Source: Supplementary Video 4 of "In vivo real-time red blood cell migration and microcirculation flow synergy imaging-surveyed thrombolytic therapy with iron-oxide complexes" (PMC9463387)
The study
The authors combine label-free capillary microscopy (CM) with wide-field laser speckle imaging to follow red blood cells and blood flow in a clot model in the legs of living, anaesthetised ICR mice, with and without clot-dissolving drugs.

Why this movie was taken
It is one of a time series (after epidermal removal, then 10 min, 1, 2, 6 and 12 h after ferric chloride) without drug treatment. This one is the 2 h point. To induce a clot, filter paper soaked in 20% ferric chloride was wrapped around an exposed leg vessel (the saphenous vein) for 3-5 min, then removed and the vessel rinsed with saline. Single greyscale CM view, no dye or label: 420 nm light with crossed polarizers, contrast coming from light absorption by red blood cells. The camera is stated to run at 60 frames per second; the movie's playback rate is not given. No clock or scale bar is visible in the two frames seen.

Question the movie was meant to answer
What is the state of red blood cell movement and blood flow in the vessels 2 h after ferric chloride?

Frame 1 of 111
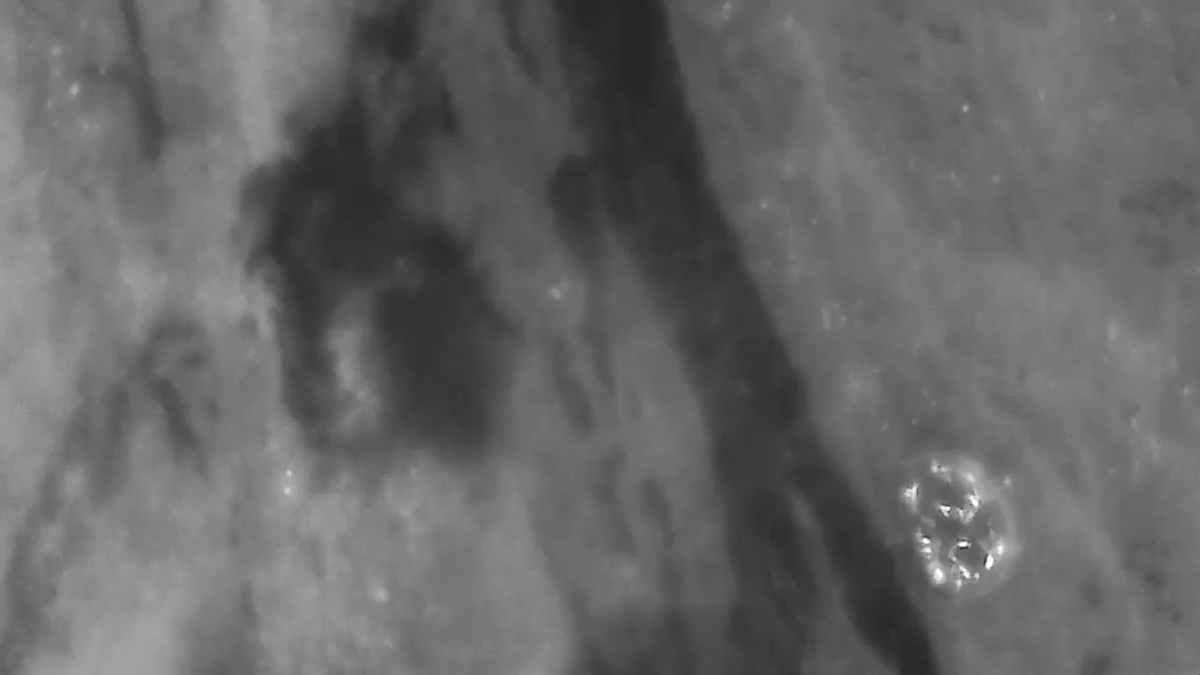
Blood in a mouse leg is being filmed through its own haemoglobin, which absorbs strongly at 420 nm, so dark areas show where red cells are packed, whether moving or trapped. Normally, veins collect red cells from capillaries through converging branches, and an intact endothelium keeps platelets and coagulation factors quiet. Ferric chloride upsets this: in other studies it damages the endothelium and makes red cells and platelets aggregate on the wall, after which thrombin and fibrin consolidate a clot. The movie asks whether red cells still travel through these vessels 2 h later, without drug treatment.

One large vessel, probably a vein, remains filled with red cells along its visible length, including a fork and a short side-branch stump. Its fairly even darkness shows no obvious cell-free gap, but a flowing column and a stagnant one could look alike in a single frame. Beside it, red cells form an irregular, blurred mass around a paler area, without the parallel walls of a vessel. This is probably blood leaked into the tissue or a clotted, distorted vessel segment; absorption alone cannot separate these or reveal fibrin. Thinner vessels nearby look faint and interrupted, from poor filling or because they run deeper. Flow must be judged from later frames.

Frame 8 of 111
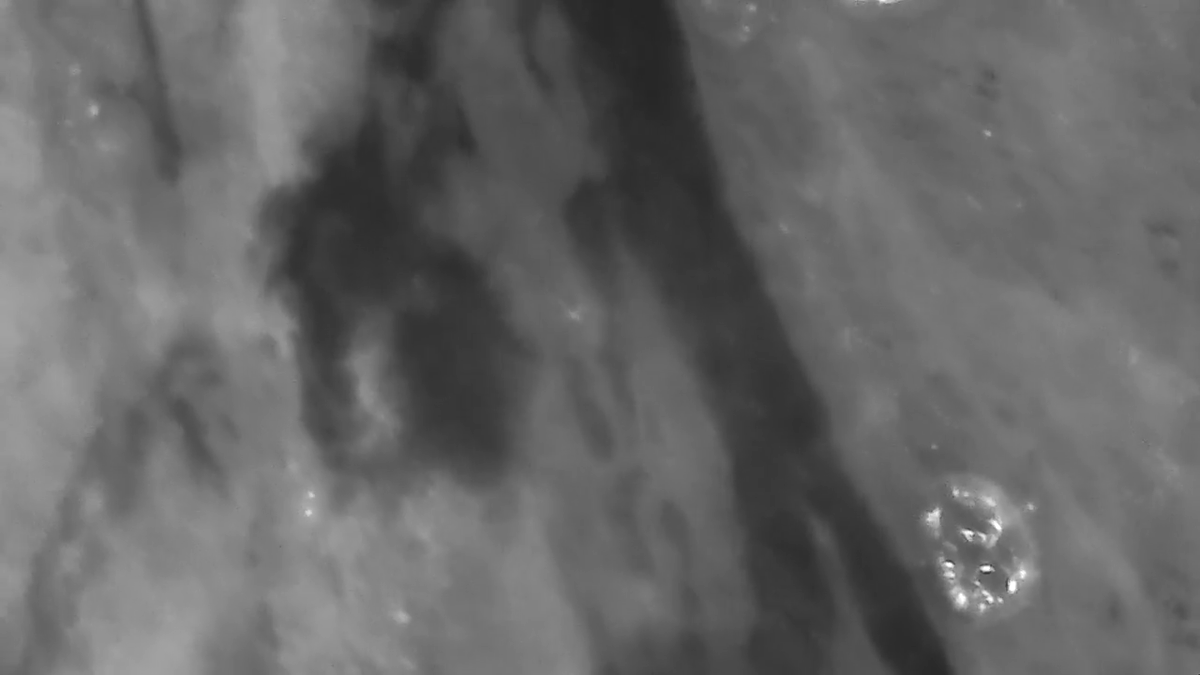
The leg tissue moves as one piece over this interval, and no red cell transport can be made out within it. The large vessel, its fork and side-branch stump, the neighbouring red cell mass and the faint small vessels all shift together by nearly the same amount. This is probably breathing, muscle movement or slow drift of the leg, so it should not be read as blood flow.

Against that shared motion, the irregular mass keeps its ragged outline and paler centre, and no red cells visibly stream through or away from it. That fits blood held in place, either trapped in a clot or leaked into the tissue, though seven frames may span only about a tenth of a second if every camera frame was kept.

The large vessel stays evenly packed, with no cell-free gap or clump to follow along it. Stasis, slow flow and a dense column moving too uniformly to track all remain possible.

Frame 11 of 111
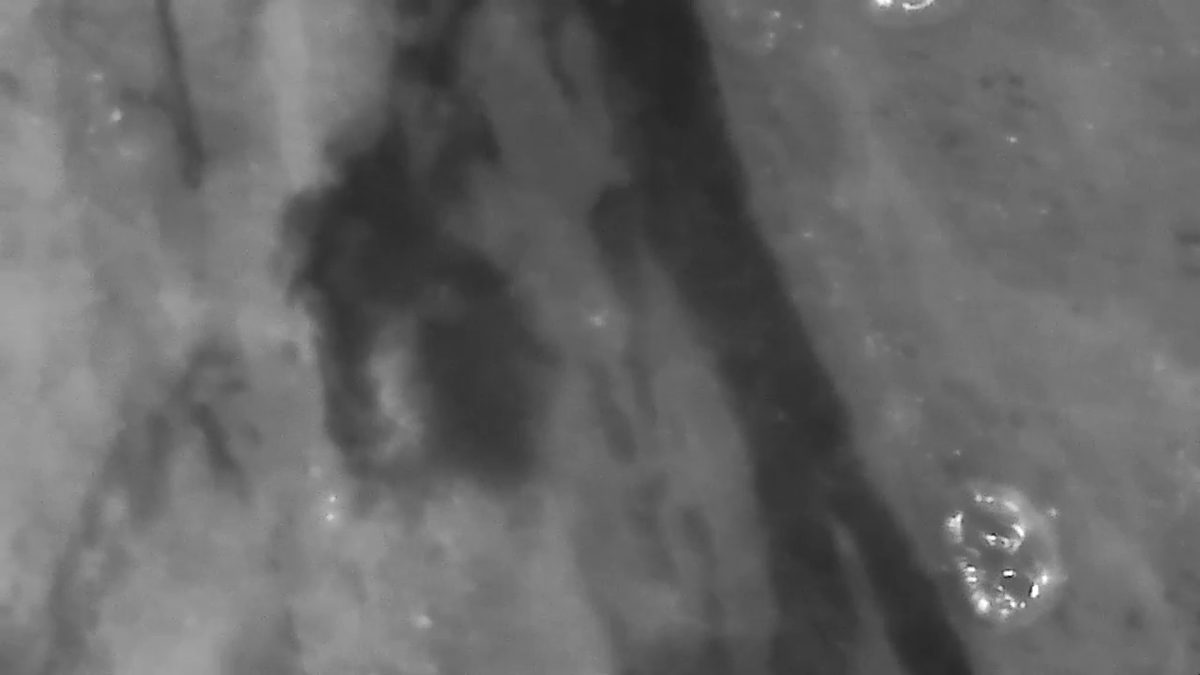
The leg keeps drifting as one piece, obliquely and only slightly more across the large vessel than along it, so this is still tissue motion and not blood flow. Breathing, muscle tone or a shift of the leg under the microscope could each cause it. The vessel, its fork and stump, the thin vessels and the red cell mass all keep their spacing.

Once that drift is discounted, the mass holds the same ragged edge, paler centre and faint internal mottling. Its red cells therefore behave as if mechanically tied to the surrounding tissue, as expected of clotted or leaked blood, though this still does not show which. Nothing visibly breaks off or seeps outward.

The large vessel keeps its width and even darkness, with no visible pulsation or passing gap. If every camera frame was kept, this is only about a twentieth of a second, too short to rule out slow flow or a uniformly packed moving column.

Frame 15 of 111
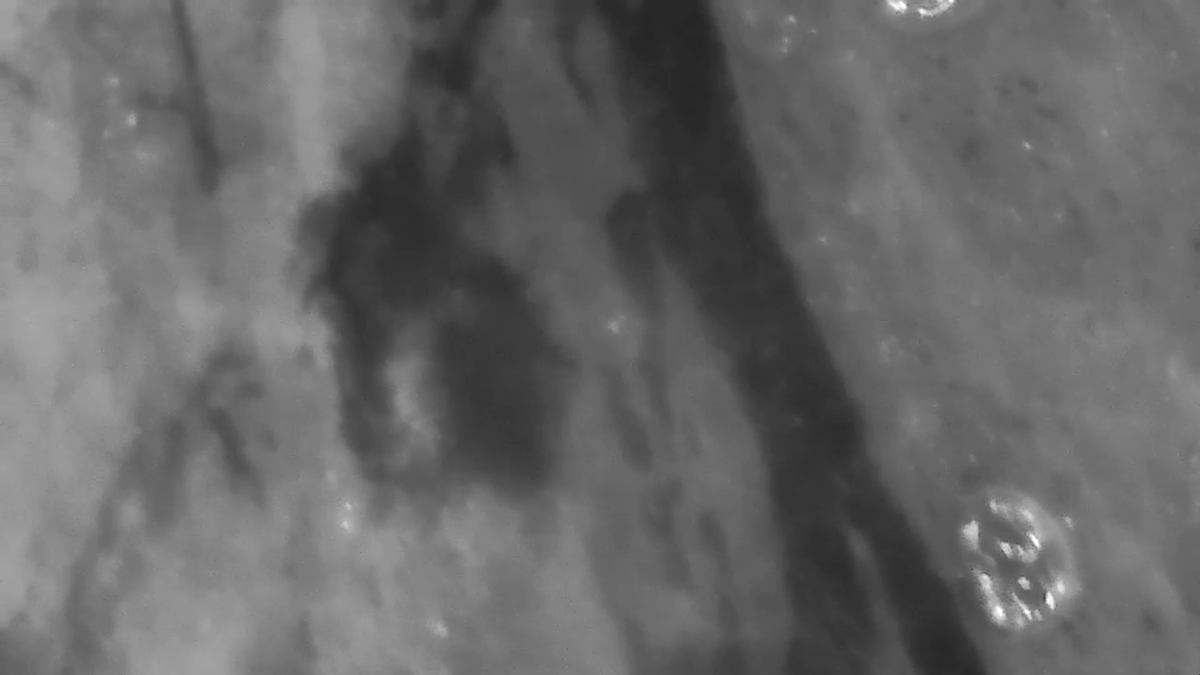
The red cells in the mass and small vessels still show no transport of their own, and the leg tissue carries them all along in the same steady drift. Besides the mass, a thin vessel near it gives a useful check: its dark red cell column fades out abruptly, and that end neither advances nor retreats relative to the surrounding tissue. Either red cells are not filling the next stretch, as would happen beyond a blockage, or the vessel simply dives below the depth where its absorption can be seen. The short dark segments on the far side of the mass also keep their places, so they behave like fixed pieces of vessel or trapped blood rather than travelling red cell clusters.

The large vessel now shows faint mottling, but the whole field sharpens in the same frame, so this cannot be taken as red cells starting to move. Its flow state remains unresolved.

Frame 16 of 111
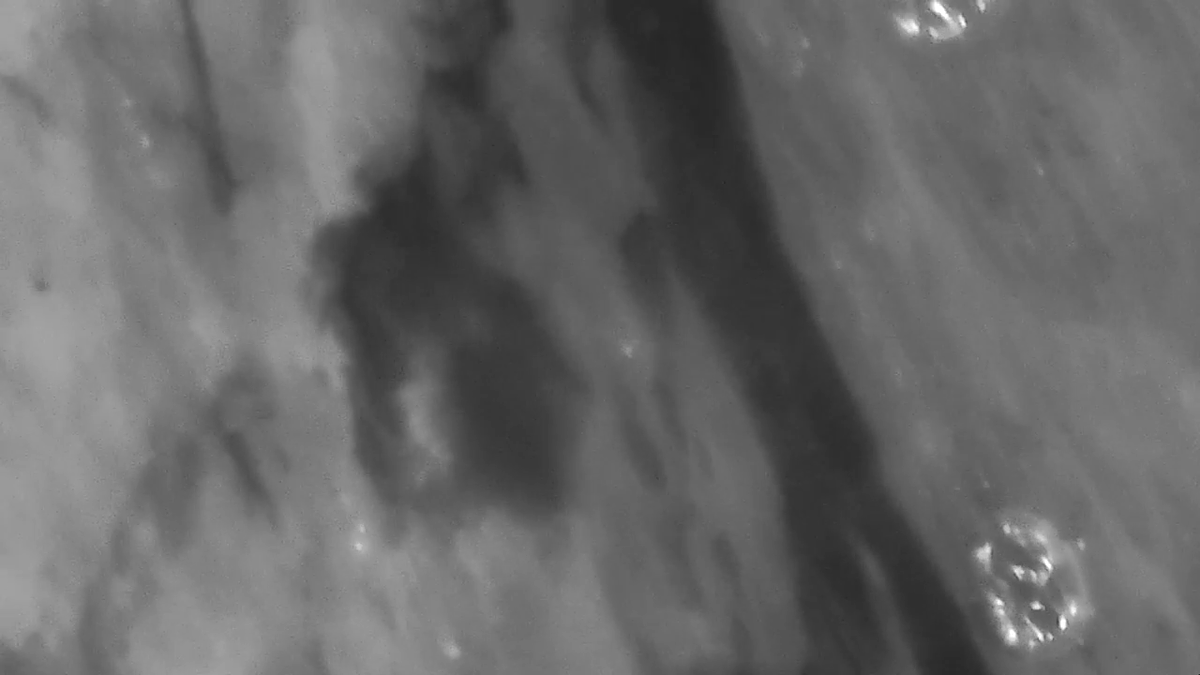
The leg tissue now makes a quicker jerk, and it runs mostly along the large vessel, from trunk toward fork, where the earlier drift was more oblique. A breath, a brief muscle twitch or a nudge to the leg could each do this. Motion along a vessel could pass for blood flow, but the vessel's fork and side-branch stump move with its red cell column, and the red cell mass and the thin vessel's end travel a similar distance. The whole tissue is moving, and no red cell movement relative to the vessel walls can be made out.

The mass keeps its ragged outline and paler centre through the jerk. This again fits blood held in the tissue or in a clot, though one frame cannot show how firmly it is held.

The faint mottling in the large vessel has smoothed out while the surrounding tissue smears along the direction of movement, so its loss is probably motion blur and says nothing about flow, which stays unresolved.

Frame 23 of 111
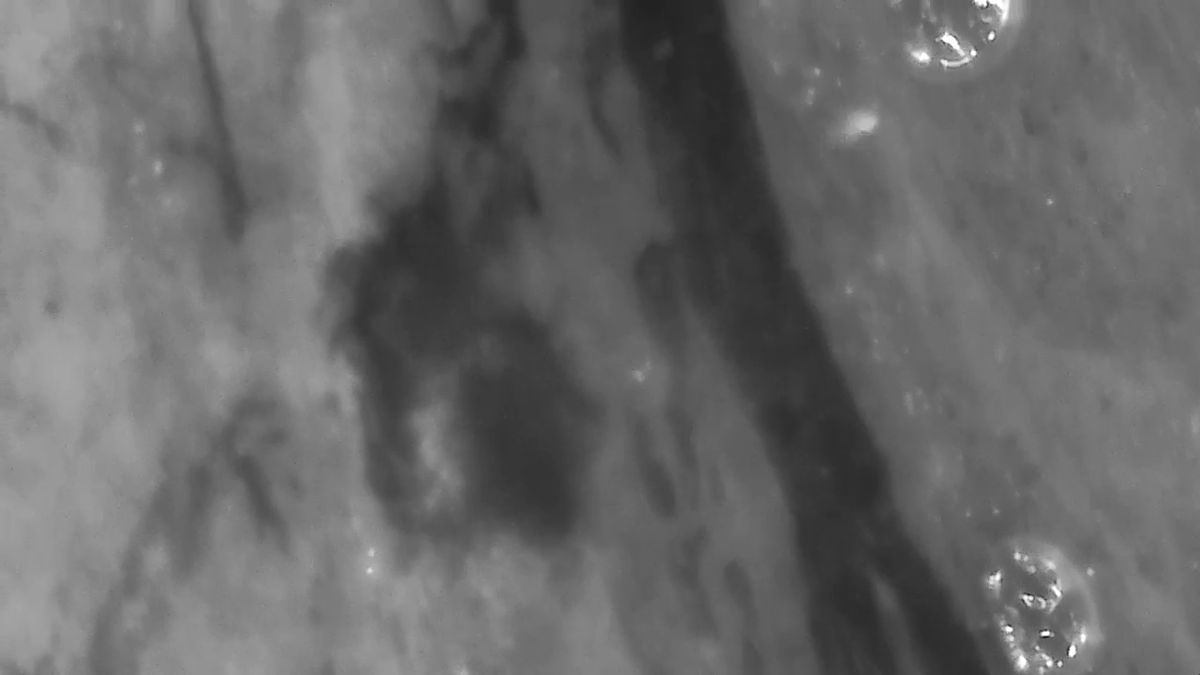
The leg tissue settles from the jerk into a slower, uneven slide, still mostly along the large vessel and toward its fork, and no red cells can be seen moving independently of it. The vessel's fork, side-branch stump and red cell mass travel together, so this is not flow.

As the slide brings more of the tissue beyond the mass into view and into focus, the red cell mass appears to join narrow, winding dark strands at its end nearest the trunk side of the vessel. These are probably small vessels holding red cells, which would link the mass to the vasculature: either a clotted, distorted vessel or blood leaked from one. The mass keeps its ragged outline and paler centre, and its internal patches neither circulate nor spread, supporting trapped blood over perfused blood.

The large vessel shows mottling and a few pale flecks again, but no procession of gaps or clumps along it. The return of this texture with focus supports blur as the reason it vanished earlier. Its column could still be static, slow or moving too uniformly to follow.

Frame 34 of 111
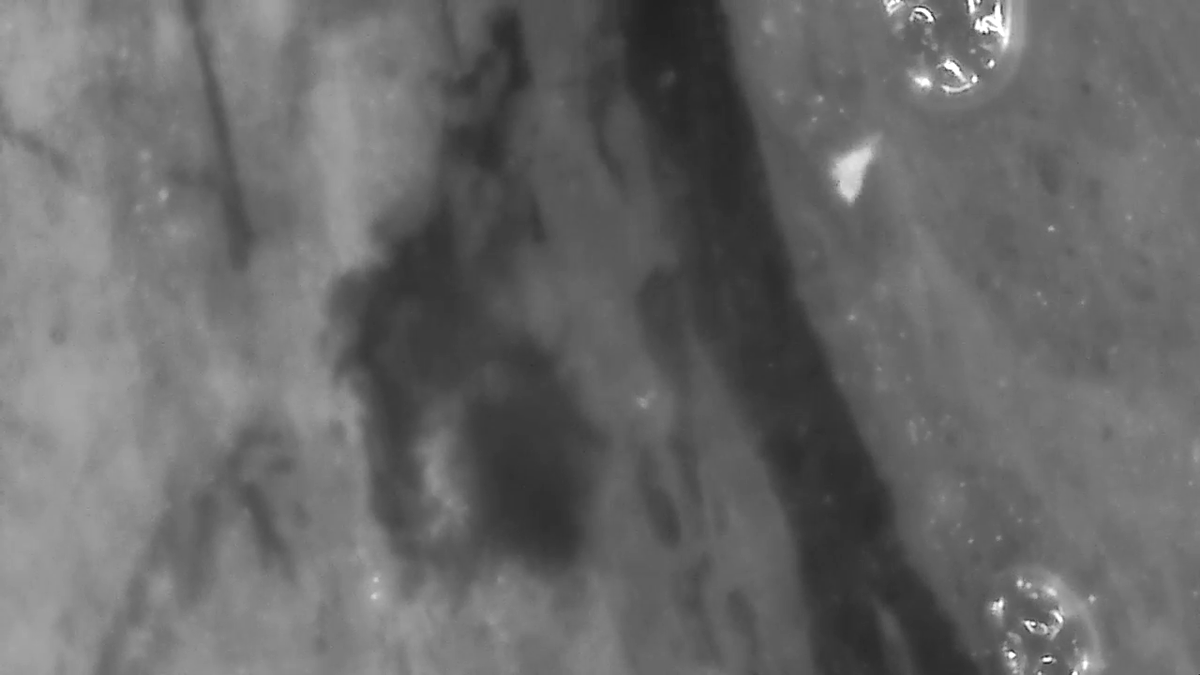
The leg tissue makes a second quick step along the large vessel, again from trunk toward fork, at frames 26 and 27, and then comes to rest from about frame 28. With the jerk at frame 16 only about ten frames earlier, the tissue is being carried in uneven steps, and neither a breath nor a twitch can be singled out. The rest gives the clearest chance so far to see red cells moving on their own.

None visibly do. The red cell mass keeps its ragged edge, internal patches and paler centre while the tissue is still, so its blood is not circulating at a rate detectable here. This strengthens the case for clotted or leaked blood, without separating the two. The thin vessel's red cell column still ends at the same place in the tissue.

In the large vessel, a pale fleck moves only as far as the side-branch stump and fork, so it is not carried along the vessel. It may lie in a static column, on the wall or in overlying tissue, so it cannot prove stasis. With tissue motion removed, no texture travels along the column either, but the quiet stretch may last only about a tenth of a second, leaving slow or uniform flow possible.

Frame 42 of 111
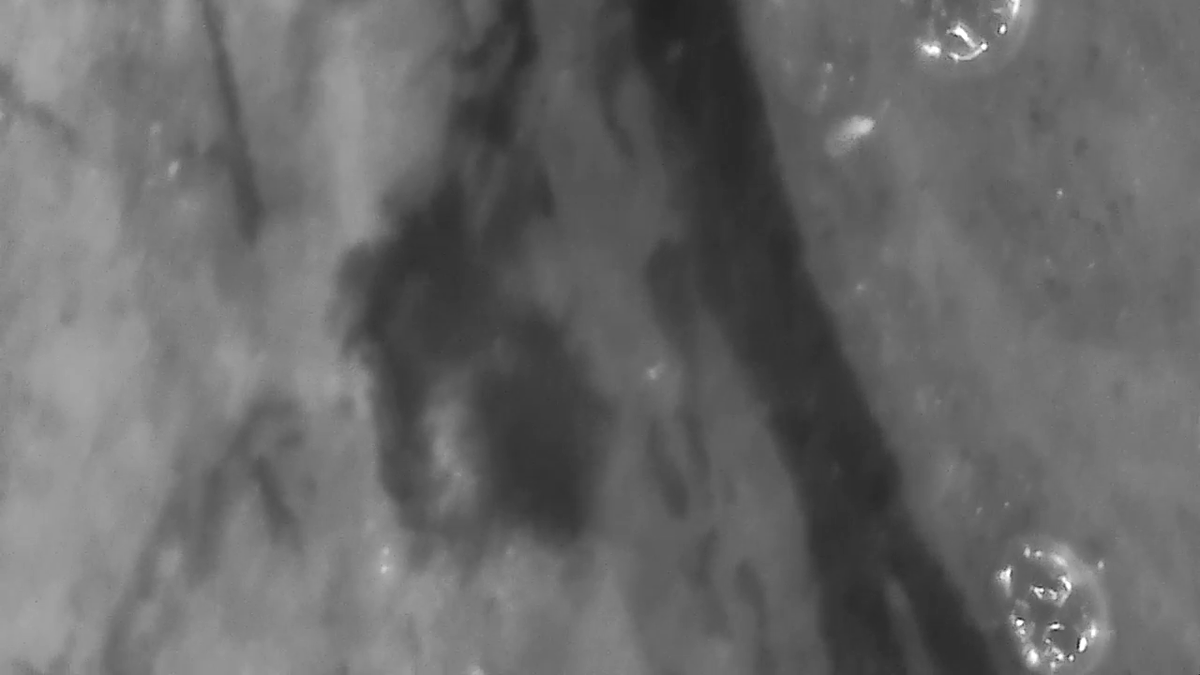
The leg tissue reverses: after a near rest it creeps back from about frame 35, and in the last two frames it jerks quickly, oblique to the large vessel and with its larger part from fork toward trunk. This is opposite to the jerks at frames 16 and 26, so it looks like a return stroke and not a repeat of the same movement. Recoil after a breath, muscle relaxation or a shift of the leg under the microscope would all fit, and no rhythm can be read from it.

The quiet part lengthens the test for flow, and the red cells still show none of their own. The mass keeps its patches and paler centre, the thin vessel's column keeps its end point, and the large vessel's pale fleck holds its place. When the jerk comes, the fleck, fork, side-branch stump and mass move together by similar amounts. The mass does not slosh or shed material, which fits clotted or tissue-held blood. The large vessel's flow remains unresolved, because its even column offers little to track and motion smears its texture again.

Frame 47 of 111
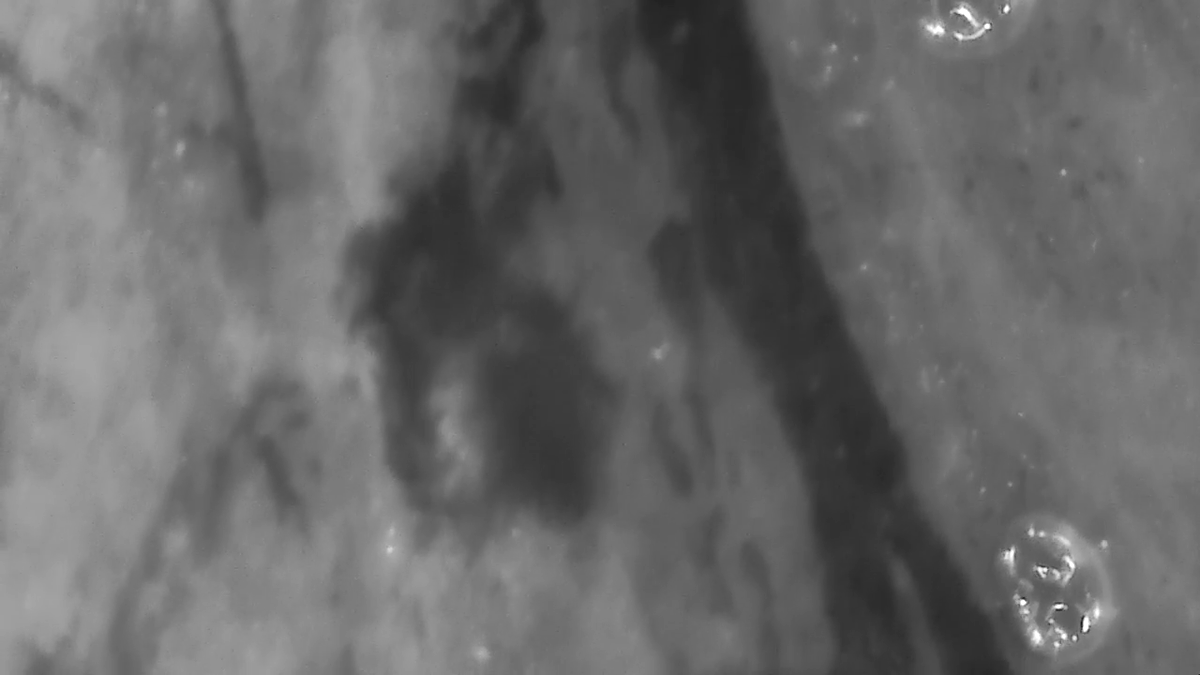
The leg tissue goes on moving obliquely to the large vessel, now in smaller, uneven steps that still run mostly from fork toward trunk, and the red cells still show no transport of their own. This continues the return movement that began before the jerk at frame 41, and what drives it remains open.

The movement has a large component along the vessel, yet the pale fleck within the vessel's outline shifts with the side-branch stump and the fork by about the same amount, so the column gains no distance along its walls. The red cell mass and the thin vessel's end follow too. The mass keeps its paler centre and inner patches through this reversed movement, with no visible shedding, which again fits clotted or tissue-held blood.

The large vessel's faint texture holds no gap or clump that advances, so stasis, slow flow and uniform flow remain unseparated.

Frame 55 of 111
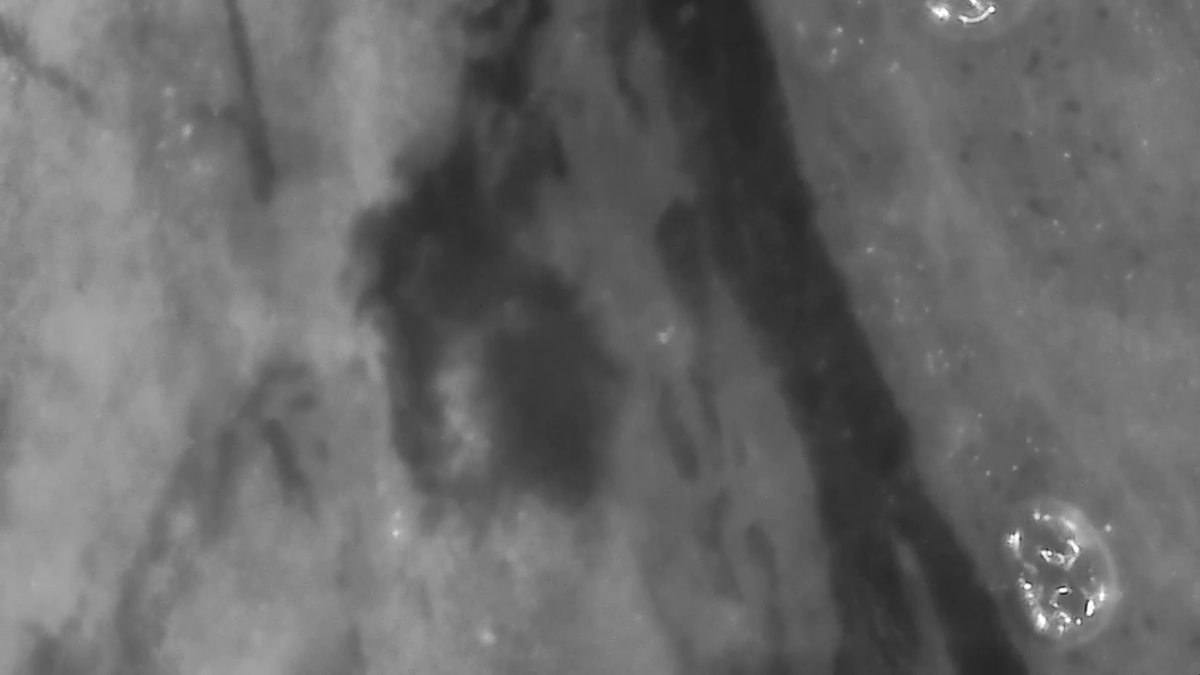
The leg tissue completes its return movement, with one more brisk step at frame 49, and lies almost still from about frame 51. It first travelled from trunk toward fork and has since come back toward the trunk, so the two excursions are opposite strokes and not two identical breaths.

The rest also gives a second quiet test for flow. The red cell mass keeps its ragged edge, paler centre and a faint pale streak within its upper lobe, none of which stretches or shifts against the surrounding tissue. After being carried both ways its blood still shows no internal circulation, again fitting clotted or tissue-held blood.

In the large vessel, the pale fleck keeps its distance from the side-branch stump and fork, and no gap, clump or fainter texture advances along the column once tissue motion is removed. Fast flow with visible texture looks unlikely, but slow or featureless flow cannot be excluded.

